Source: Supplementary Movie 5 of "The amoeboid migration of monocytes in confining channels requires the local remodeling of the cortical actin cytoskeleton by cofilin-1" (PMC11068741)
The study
The authors place THP-1 cells, a human acute monocytic leukemia line used as a monocyte model, in narrow channels that simulate the microvasculature. They film the cells and use siRNA to test what actin regulators do in cell shape, blebbing and migration.

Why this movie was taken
It shows one THP-1 monocyte-like cell treated with siRNA against cofilin-1, an actin severing factor. The cell expresses LifeAct-EGFP, a marker of filamentous actin (F-actin), shown in greyscale (brighter means more signal). This is the ventral focal plane; a companion movie shows a central focal plane, but whether it is the same cell is not stated. There is a single panel, with the channel running vertically. Microchannels are coated with VCAM-1 (1 µg/mL) and are 3 µm high, 8 µm wide and 100 µm long; the channel walls are not marked. The printed clock runs from 0 to 260 min over 53 frames, which works out to about 5 min per frame. No scale bar is visible in the frames supplied.

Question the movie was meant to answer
In a confined monocyte treated with cofilin-1 siRNA, how do F-actin and the shape of the two cell ends behave over time, and does the cell change position in the channel?

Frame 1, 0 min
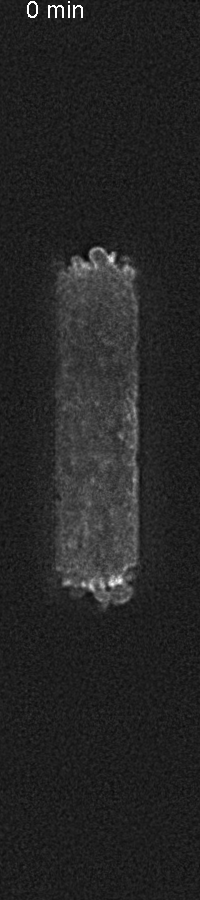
This THP-1 cell is squeezed into a channel lower than its resting diameter, as a monocyte would be in a capillary. Its shape depends on the cortex, a thin layer of F-actin and myosin II under the membrane. In confined amoeboid cells, myosin tension raises internal pressure; where the cortex weakens or detaches, the membrane balloons into a bleb, then actin reassembles beneath it and myosin can pull it back. Directed movement usually needs one end to protrude while the other contracts. Cofilin-1 severs ageing filaments and recycles actin monomers, so its depletion might slow turnover. In confined melanoma cells, however, cofilin-1 RNAi alone reduced motility, bleb size and cell stiffness without measurably changing turnover at bleb necks (PMC8253594). The experiment asks whether the ends can still remodel and the cell still move.

At the start, the cell appears to fill the channel's width as a blunt column, a little over 30 µm long if it spans all 8 µm. LifeAct shows a fine, fairly even ventral F-actin meshwork, without obvious stress fibres. Both ends carry several small blebs, so neither is clearly the front. The largest has an F-actin rim around a dim interior, suggesting its cortex has already reassembled. Bright F-actin clusters lie among and at the bases of the blebs, perhaps remnants of earlier retractions. One frame cannot reveal turnover or migration.

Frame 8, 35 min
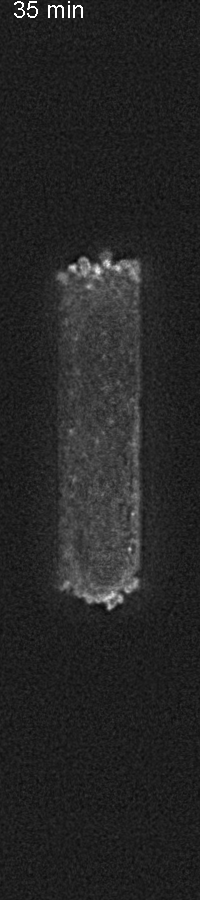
The cell keeps blebbing at both ends and rocks slightly in the channel without net movement. Each end shows a different set of small, F-actin-rimmed blebs every 5 min, so the cortex there still assembles and remodels despite cofilin-1 siRNA. In other cells a bleb expands in 10-30 s and retracts over 1-2 min (PMC4632591), so these are probably successive blebs rather than the same ones changing shape.

At 10 min one end extends a thin protrusion about 5 µm long (if the cell spans 8 µm), with a dim distal part. By 15 min it has folded into a short looped bleb, and both ends have shifted about 0.7 µm toward that side at nearly constant length. By 25 min both are back, even slightly beyond where they began. The body therefore gave way briefly in the direction of the protrusion, but it never became a leading edge. Cytoplasm probably moves from one end to the other as the cortex yields on one side and contracts on the other, with no stable front-rear difference.

F-actin puncta become clearer on the ventral surface, most at 30 min, perhaps endocytic patches or small adhesions. Some light up again at the same spot 5-20 min apart. Without a control cell, none of this can be assigned to cofilin loss.

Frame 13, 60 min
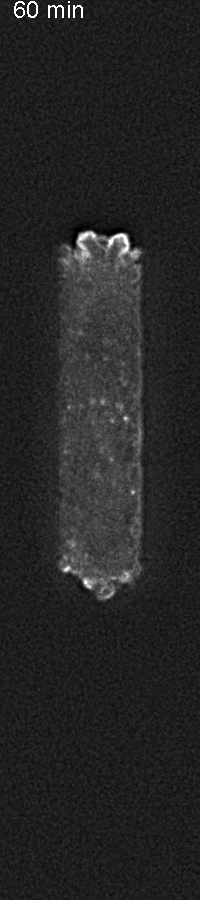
The cell shifts along the channel toward the end that now carries the larger blebs. Through 50 min its position fluctuates by only a few tenths of a micrometre. At 55-60 min both ends move the same way, by about 1.6 µm at the advancing end and 1.1 µm at the other compared with 45 min (if the cell spans 8 µm), so the cell also lengthens slightly. Several ventral F-actin puncta argue against stage drift: one near mid-cell lights up at the same spot at 40, 45, 55 and 60 min while the ends move around it.

Blebs at the advancing end differ in each frame: a small round one on a narrow neck at 40 min, a smooth dome at 45, a crumpled one at 55, then two lobes about 2 µm across with thick F-actin rims at 60. The crumpled rim suggests myosin pulling on reassembled cortex. The opposite end mostly shows compact F-actin clusters, probably retracted blebs, but regrows a round bleb by 60 min, so polarity is weak at best.

Most ventral puncta differ between frames, including a row across mid-cell at 60 min, but because some return to fixed spots they may mark lasting contact sites whose actin flickers. Actin remodelling therefore persists under cofilin-1 siRNA, though residual protein is unknown.

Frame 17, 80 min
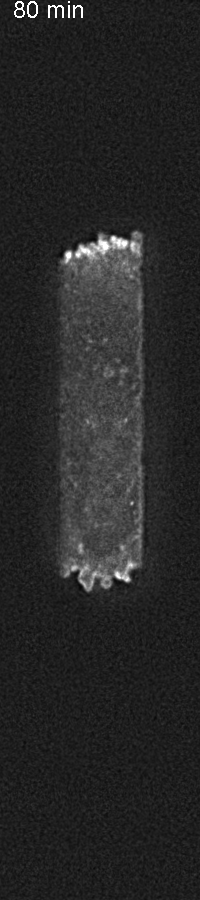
The cell rocks back and then forward again as blebs cycle at both ends. By 65 min both ends have slid back together by about 1 µm (if the cell spans 8 µm). By 70 min they have returned, and at 75-80 min the cell sits slightly beyond its 60 min position. Its length changes by no more than about 0.9 µm, so as one end pushes out the other draws in. A ventral F-actin punctum near mid-cell appears at the same spot at 60, 75 and 80 min, so the movement is the cell's rather than the stage's.

At the end that had advanced, the two thick-rimmed lobes are gone by 65 min, leaving compact F-actin clusters. At 70 min fresh round blebs appear, the largest about 2 µm across with a thin F-actin rim. Smaller rings crowd the edge at 75 min, and by 80 min a row of bright clusters remains, probably blebs drawn in by myosin. Dense clusters giving way to thin-rimmed blebs within 5 min suggests actin is still cleared or redistributed, despite cofilin-1 siRNA.

From 70 min this end stays slanted, one side leading by about 1.5 µm. The opposite end regrows ringed and angular blebs, so pressure probably vents both ways.

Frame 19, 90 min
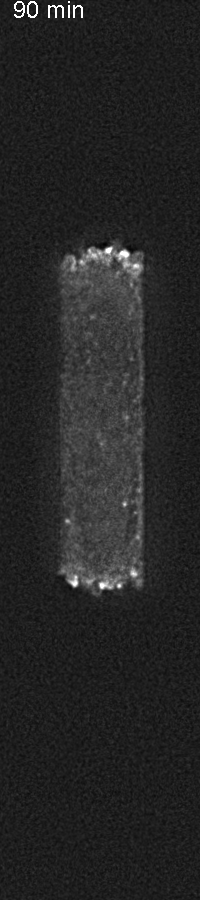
The cell rocks back by about 0.7 µm (if it spans 8 µm), and the bias at its slanted end dissolves. The leading side draws back by about 1.3 µm between 80 and 90 min while the lagging corner puts out a small, F-actin-rimmed bleb, leaving a low dome. That slant was therefore a passing difference in local bleb activity, not a developing front.

The row of bright F-actin clusters there thins to two main ones by 90 min, with dimmer blebs between and beside them, so actin is still being redistributed within minutes. The opposite end moves outward by a similar amount to the other's average retreat, even though its ringed, angular blebs at 80 min have given way to compact clusters on a flatter edge, probably as myosin draws the blebs in. Cell length stays nearly constant, so volume given up at one end is probably taken up at the other. A ventral punctum near mid-cell shows at the same spot at 80, 85 and 90 min while both ends move, so the back-and-forth shift is the cell rocking over a stationary floor, not image drift. Without persistence in either direction it is not migration.

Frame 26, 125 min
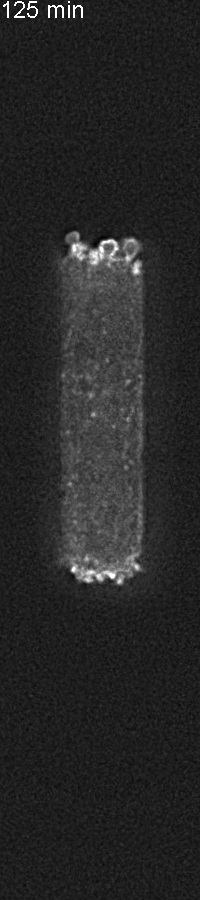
The cell rocks as one column, with its two ends taking opposite parts. It sits forward, toward the end that was slanted earlier, at 95-105 min; by 110 min both ends have slid about 1 µm the other way (if the cell spans 8 µm), and by 125 min both have come forward again by about 1.3 µm. Length hardly changes. The blebs fit this: at 110 min the first end is a flat row of dense F-actin clusters while the opposite end carries ringed blebs up to about 2 µm across, and at 125 min the first end has several round blebs while the other has drawn in to compact clusters. One end probably yields where its cortex weakens as myosin pulls in the other, with pressure coupling the two. Small blebs still appear at both ends at 100, 115 and 120 min, and 5 min sampling could miss whole bleb cycles, so a regular rhythm is not established.

A mid-cell punctum keeps its place through several of these frames, so the stage is not moving.

The blebs at 125 min differ in rim brightness, probably reflecting different stages of cortex reassembly. They replace a dimmer, lower edge seen at 120 min, so F-actin still rebuilds within 5 min despite cofilin-1 siRNA.

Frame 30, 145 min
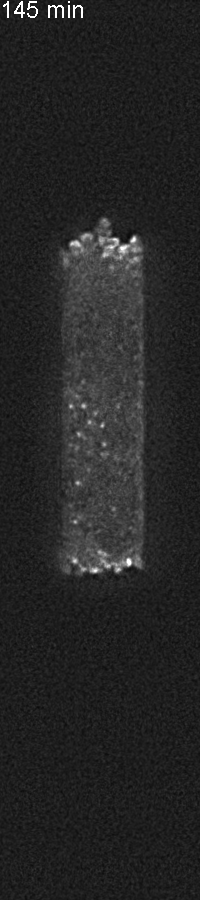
The cell keeps remodelling both ends while its rocking quietens, and it inches forward by about 0.7 µm over 20 min (if it spans 8 µm). By 135 min the round blebs at the end that was blebbing at 125 min have become dense F-actin clusters, and one side leads the other by about 1.5 µm. The slant is weaker at 140 min, and by 145 min new rimmed blebs fill in the lagging side and a dim, stacked protrusion extends 2-3 µm from the middle. Its weak F-actin suggests a recent bleb with little rebuilt cortex. The opposite end blebs at 130-135 min, then its blebs draw in by about 1 µm to a flat row of clusters, probably under myosin tension.

F-actin puncta become roughly twice as numerous as at 125 min and concentrate on one side of mid-cell. Several, including an adjacent pair, keep their positions from 140 to 145 min. These could be podosome-like contacts or persistent endocytic sites. Their fixed positions show the channel floor is not drifting in the image, so the small forward shift belongs to the cell.

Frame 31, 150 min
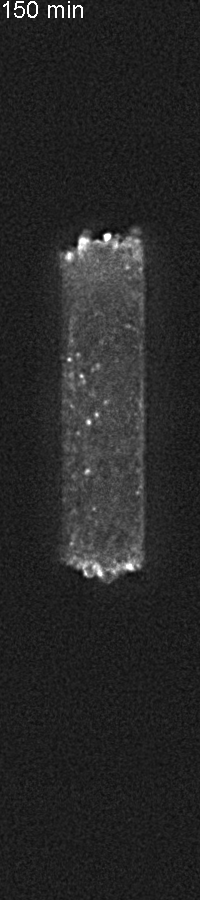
The cell swaps the activity of its two ends, but its body stays put within about 0.3 µm (if it spans 8 µm). At the end that bore the dim, stacked protrusion, the protrusion is gone within 5 min and its tip has come back by about 1 µm. Several arched bleb rims there have given way to a few compact, very bright F-actin clusters, probably blebs drawn in by myosin as their new cortex condensed. Dim caps just beyond a cluster and at one corner may be fresh, actin-poor blebs, so retraction is not uniform. That end now slopes by about 1 µm the opposite way from 135 min, so its lopsidedness has no fixed side. The opposite end changes from a flat row of clusters to ringed blebs bulging about 1 µm, consistent with pressure venting there, though the link is a guess.

The ventral puncta are partly reshuffled. One member of the adjacent pair seen at 140-145 min has gone and the other has dimmed, and new puncta lie closer to the first end, but at least four others are at the same spots as 5 min earlier, two of them brighter. They therefore look like fixed sites, perhaps contacts, whose F-actin rises and falls over minutes.

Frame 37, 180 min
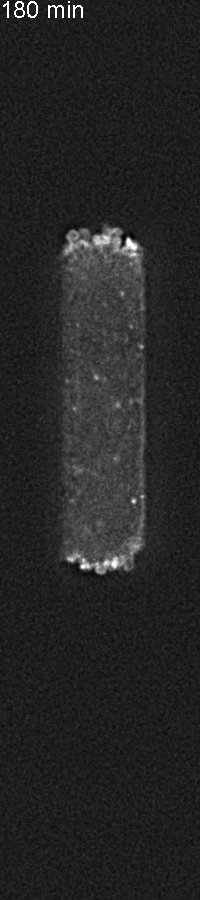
The cell keeps remodelling both ends and edges forward by only about 0.5 µm in 30 min (if it spans 8 µm). The large rocking of the first two hours is absent, and bleb appearance no longer alternates: both ends carry prominent rimmed blebs at 160 min and both are compact rows of F-actin clusters at 165 min. Each end can evidently run local bleb cycles on top of any pressure coupling between them.

At the more changeable end, round and angular rims at 160 min give way to clusters on a low dome at 165 min, which brighten by 170 min. An angular, thick-rimmed bleb about 2 µm across appears by 175 min, then thinner rings by 180 min. Angular rims probably mark cortex crumpling under myosin. The opposite end's single round bleb is gone within 5 min.

Most ventral puncta differ between frames, but several return to the same places. One near mid-cell holds its position from 150 to 165 min, and two others vanish and then reappear at their earlier spots by 175 min. The F-actin at such a site therefore comes and goes while the site stays, which favours fixed contacts over wandering endocytic patches, without proving it. Fewer bright ones remain by 180 min.

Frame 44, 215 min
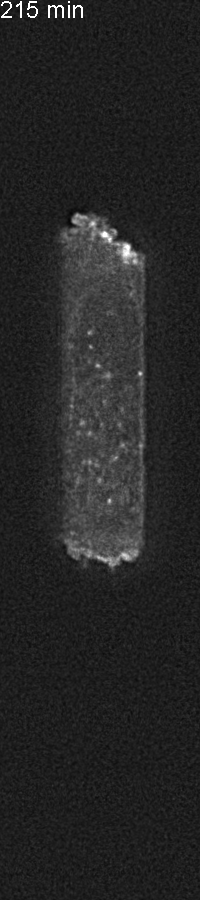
The cell builds its strongest one-sided protrusion since the slanting episodes at 70-85 and 135-140 min, and inches about 0.5 µm toward that end over 35 min (if it spans 8 µm). At the more changeable end, F-actin has gathered into a nearly level row of clusters at 200 min. A rimmed bleb rises on one side by 205 min, and that side keeps gaining, leading the other by about 2.5-3 µm at 215 min. Rimmed blebs top the leading side while dense clusters hold the lagging one, probably cortex compacted by myosin.

The opposite end, which carries only small blebs and clusters through 200 min, tapers into a smooth wedge by 205 min, with a thin, continuous F-actin edge along one flank. The wedge is more symmetric by 210 min, and its corners refill by 215 min. A more uniform cortex may briefly suppress blebbing there, which is what a weak rear would look like, but it lasts only about 10 min.

Ventral puncta become more numerous again. Many change between frames, but one near mid-cell recurs at nearly the same place in most frames from 185 to 215 min, and several others do so less often. These lasting sites stay still while the ends advance.

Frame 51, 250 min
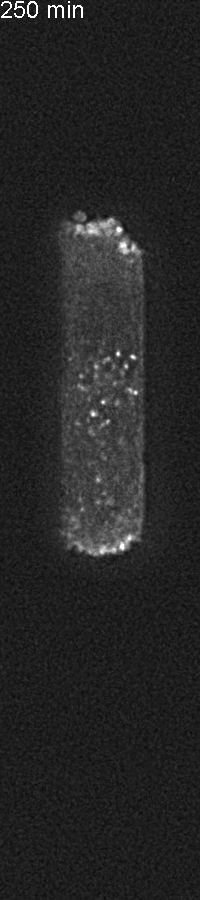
The cell repeatedly rebuilds a slope on the same side of one end, while its body creeps forward by about 0.7 µm (if it spans 8 µm). The slope is not simply held: its lead measures about 2 µm at 220 min, under 1 µm at 225 min, 3 µm at 230 min, again under 1 µm at 235 min, and about 2 µm by 250 min. Asymmetry can therefore return to one side without making that end a strong front.

F-actin condenses into bright clusters along the slope at 220 min, then a narrow-necked bleb rises at 225 min. By 230 min a chain of blebs reaches about 2 µm beyond the 215 min tip, ending in a ring with an F-actin rim; a dimmer-rimmed bleb beside it is probably younger. New blebs may bud where reassembled cortex stays weak. The chain is gone by 235 min, leaving a dome, and a dim bleb appears at 250 min. The opposite end moves in and out by less than 1 µm.

Ventral puncta grow in number from 225 min and gather around mid-cell by 240-250 min. Some change between frames, but at least two sites there light up in almost every frame from 235 to 250 min at fixed positions. That persistence fits podosome-like contacts better than brief endocytic patches, though nothing here identifies them.

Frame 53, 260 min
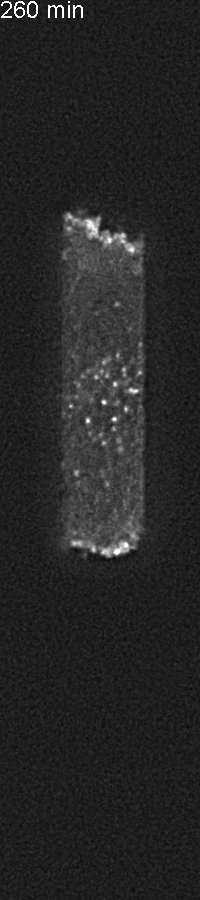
The cell ends the movie with both ends still remodelling and no decisive move. At the lopsided end, the slope gives way by 255 min to a notched edge. F-actin clusters in the middle have drawn in by about 1 µm (if the cell spans 8 µm), probably under myosin, while the lagging side has filled out. By 260 min the same side leads again by about 2-2.5 µm, along a stepped row of clusters. The bias is therefore rebuilt rather than held rigidly, perhaps because cortex or wall contact differs across that end. A faint bulge at the lagging corner may be a young, actin-poor bleb.

The opposite end bulges by nearly 1 µm at 255 min, then draws back, in step with the first end's retreat and return. Mid-cell puncta change partly, but several light up at the same spots at 250, 255 and 260 min, so sites last longer than any one frame suggests.

Over 260 min, this cell keeps blebbing and reorganising F-actin and advances only about 3.5-4 µm, roughly a tenth of its length. Remodelling evidently continues after cofilin-1 siRNA, but linking the slow progress to cofilin loss needs control cells and a measure of residual protein.

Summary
Confinement makes this THP-1 cell a column about 32 µm long (if it spans 8 µm). In confined amoeboid cells, myosin pressurises the cytoplasm, membrane bulges where cortex is weak, and actin rebuilds beneath it. This cell does so at both ends throughout: small F-actin-rimmed blebs at 0 min, dense clusters at 80 min, a dim-tipped protrusion at 145 min, rimmed blebs at 180 min and a stepped row of clusters at 260 min. The clusters are probably retracted blebs.

The two ends are coupled. For about two hours the column rocks by around 1 µm, one end going out as the other comes in, at nearly constant length. The rocking then quietens. One end is repeatedly lopsided, most strongly from 215 min, without becoming a stable front. From first frame to last, both ends shift the same way by about 3-4 µm, under 1 µm per hour. Ventral F-actin puncta roughly quadruple from the first two hours to the last 30 min, gathering at mid-cell. Many light up again and again at fixed spots.

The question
Both ends keep blebbing and regrouping F-actin within 5 min intervals, so remodelling persists after cofilin-1 siRNA. Neither end becomes a lasting front or rear. The cell does change position, but barely: about a tenth of its length. The image does drift sideways by about 0.6 µm, mostly in the first 2.5 h. The recurring puncta follow that sideways drift but show almost no shift along the channel, while the ends move past them, so the slow advance is mainly real creep.

The companion central-plane movie shows the same cell, with matching end positions and the same protrusion at 10 min. In the paper's other movies, a motile LifeAct cell covers about 25 µm in 90 min. A non-motile LifeAct cell, with no siRNA mentioned, also blebs and rocks at both ends, carries ventral puncta and shifts about 9 µm in 240 min, though its image drift was not tested against fixed sites. Blebbing at both ends, rocking and puncta are therefore not peculiar to cofilin-1 siRNA. Single cells cannot show whether the slower creep is. In confined melanoma cells, cofilin-1 RNAi alone lowered motility and cell stiffness (PMC8253594). Knockdown in this cell is not measured, and 5 min sampling cannot resolve single bleb cycles.

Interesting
First, the ends rock together. I am confident of the coupling, which both focal planes show, but not of its cause: cytoplasm may be squeezed from a contracting end to a yielding one, or fluid pressure in the channel may push the cell. Faster imaging with labelled myosin II, and local myosin inhibition at one end, would test this.

Second, ventral puncta keep returning to the same spots for hours while the cell slides over them. They could be podosome-like contacts on VCAM-1, or responses to small features of the channel floor; wandering endocytic patches fit less well. Their increase could include a slight focus change. Vinculin or clathrin co-labelling, and channels without VCAM-1, would separate these. It would also show whether contacts restrain the rocking, which subsides as puncta become common.

Third, the more active end leans one way at 70-85 min, the other at 135 min, back at 150 min, and the other again from 205 min. I am confident of the reversals. Local cortical weakness that switches sides is a guess; labelled ezrin and myosin II could test it.

